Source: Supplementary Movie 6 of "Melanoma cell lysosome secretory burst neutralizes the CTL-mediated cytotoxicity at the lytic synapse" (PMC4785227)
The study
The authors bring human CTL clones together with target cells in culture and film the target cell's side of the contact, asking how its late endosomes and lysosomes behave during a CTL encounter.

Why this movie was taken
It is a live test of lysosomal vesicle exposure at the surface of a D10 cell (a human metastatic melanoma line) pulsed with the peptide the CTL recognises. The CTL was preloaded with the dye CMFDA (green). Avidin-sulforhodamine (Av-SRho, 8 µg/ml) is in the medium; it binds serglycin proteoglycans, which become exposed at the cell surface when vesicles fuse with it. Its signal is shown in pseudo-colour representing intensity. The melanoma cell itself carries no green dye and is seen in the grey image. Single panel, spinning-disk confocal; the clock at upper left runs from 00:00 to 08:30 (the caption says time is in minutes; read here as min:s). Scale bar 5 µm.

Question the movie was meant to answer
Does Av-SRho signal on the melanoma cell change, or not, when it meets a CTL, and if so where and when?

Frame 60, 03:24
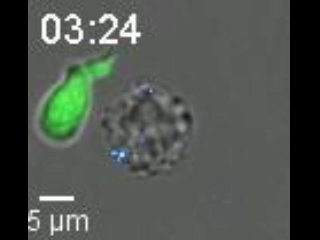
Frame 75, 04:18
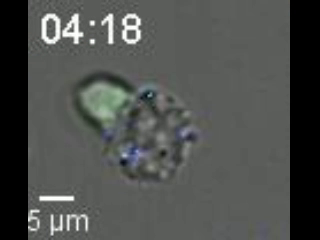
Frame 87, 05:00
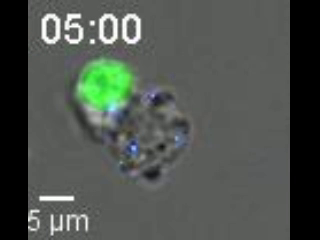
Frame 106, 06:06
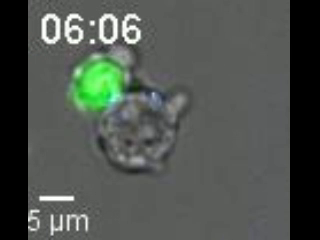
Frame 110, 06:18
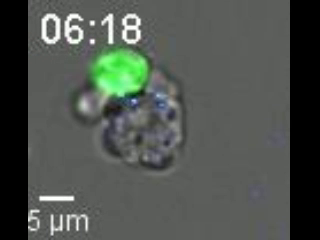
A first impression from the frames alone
Small surface bumps may precede contact label and be followed by smoothing: a possible damage-recovery-damage sequence. Seen: the melanoma outline is rough around first attachment. A refractile bump sits on the lower far side at 04:00, a small irregularity at 04:36, and a dark bump at the lower pole at 05:00. From 05:18 to 06:00 the outline is much smoother while contact label holds. Large blebs begin at 06:06. This weakens the summary's simple order of contact label (04:54) before blebbing (06:06). Inference: an early sublytic injury may be repaired as vesicles fuse at the contact, and a later hit then overwhelms the cortex. Some roughness was already present from about 02:54, before stable contact, so focus or spontaneous surface activity competes.

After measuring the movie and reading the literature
Melanoma bumps mostly resemble the cell's ordinary surface
In one filmed melanoma cell, small surface bumps grew somewhat as a killer T cell attached and then shrank, but similar roughness came before attachment and on a cell with no T cell, part of the change follows focus, and nothing in the movie tests whether injury or repair was involved.

What cannot be tested comes first. Injury, repair and re-injury needs calcium, pore-entry and membrane markers and images at several depths. This movie has none, and it shows one cell.

The described shapes are there: a bump at 04:00, ragged edges at 04:36, a knob at 05:00, a smoother outline later and large blebs from 06:06. The free edge was already rougher at 2:48-3:48, before attachment, than at 2:00-2:42 (0.33 against 0.22 µm). It reached 0.41 during attachment, 0.29 before blebbing and 0.74 afterwards. The smooth phase is not distinguishable from the movie's start or from the rough precontact phase.

Part of the change follows optics. Roughness tracks rim contrast (rho -0.65, 58 images). The first three smooth-phase images are no smoother than the rough precontact phase; the four from 05:42 all have a strongly dark rim. The CTL also fades at 04:18-04:30 as if out of focus.

Focus is not the whole story. With rim contrast matched, attachment remains rougher than precontact (p=0.024). The tallest bump reaches 0.9 µm in 8 of 14 attachment images and 9 of 36 precontact images. Matched smooth-phase images have smaller bumps without overlap, but there are only three. A modest growth and loss of bumps is probably real in this cell; these images are not independent and the tests are uncorrected.

The cause is untested. A D10 cell without a CTL in Movie 4 reaches the attachment-phase median roughness, scaled to radius, in 31 of 57 images, although that measure depends on method. Targets in Movies 2, 8 and 14 look bumpy before contact; Movie 7 cells do not, which argues against bumps being universal. The full sequence was clear in none of five movies. Movie 14 smooths under a labelled contact, without a later bleb phase before it ends. In Movie 2, the one target measured takes up propidium iodide once; a brief small pore could be missed. Total label in the main movie has no pulse matched to smoothing.

The paper's Fig. 4c shows the rough and smoother cell without comment, and no supplementary legend covers this. Reversible CTL hits on melanoma cells are reported with proper markers in PMC8410835, and bumpy rounded cells in PMC4807848.

Likelihoods for this cell: ordinary surface fluctuation plus focus 65%, contact-driven shape change without injury 28%, injury-repair-injury 5%, swelling 2%.

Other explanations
1) CTL contact first exaggerates and then removes bumps by pulling or rounding the target, with no membrane injury: about 0.28. For: the attachment excess and loss; Movie 14 goes from rms 0.96 precontact (3 images) and 0.62 in early contact (45) to 0.15 from 35:16 (26 images, 23 of them at or below 0.25), and in its late bumpy phase bright-rim images fall gradually (0.41 to 0.22), so its smoothing is not just a rim flip. Against: 2 cells only, the two differ greatly in timing, and Movie 14 was bumpy before contact.

2) Injury, repair, second injury: about 0.05. For: smoothing does come after contact label and before blebs. Against: the required tests are missing here. In Movie 2, 1 of 1 target measured had a single PI rise (0-2 up to about frame 161, about 25 by frame 176, then 19-26) with no earlier one; PI may miss a small, quickly resealed pore and that movie does not show the same shape sequence. In Movie 6 total label has no repair-like pulse during smoothing: 24 at 05:00, 11-22 from 05:06 to 06:00, then 14-18 and 38-140 after blebbing starts (whole-field sum, not contact only).

3) Early lethal swelling that uses up surface folds: about 0.02. Against: fitted radius falls from 7.18 to 6.88 µm. For: by eye, in Movie 8 small bumps become less evident as larger blebs appear, one cell, not measured.

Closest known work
PMC8410835 (passages opened): CTL inflict reversible perforin-dependent calcium events and other sublethal damage on melanoma cells, and repeated hits kill. Same: the idea of injury, recovery and further injury. Differs: reporters were used; the passages read do not describe bumps or smoothing. PMC4807848 (passages opened): rounded cells store excess membrane in bleb-like protrusions. Same: a bumpy outline without injury. Differs: no CTL, and the passages are on rounded CHO cells and modelling. PMC4785227 (source, opened): label at the contact, no shape analysis. PMC6881447 (word search, no match). Left as new: only a single-cell hint that bumps grow and then shrink around CTL attachment.

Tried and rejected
Mask solidity and inside-out edges failed: masks merged with the CTL or followed interior texture; a fixed free arc with a circle fit was used. The first Movie 4 measurement gave inconsistent values for the right cell (rms/radius about 0.046) and used a wrong scale; it was redone with radius scaling and overlaid edges (median 0.062), so the Movie 4 number depends on method. The lines labelled 'max bump' in a check printed the wrong column (fine-scale roughness) and are not used; a check gives true bump height. My earlier statement that the change was mainly focus was narrowed after checks. Clock: at 6 s per image the right CTL centroid moves at a median of 26 and up to 70 µm/min, partly shape change; Fig. 4c labels the same times as minutes. Movie 7 cells are larger, smooth and filmed differently, so not a matched control but evidence against a universal bumpy D10 surface.

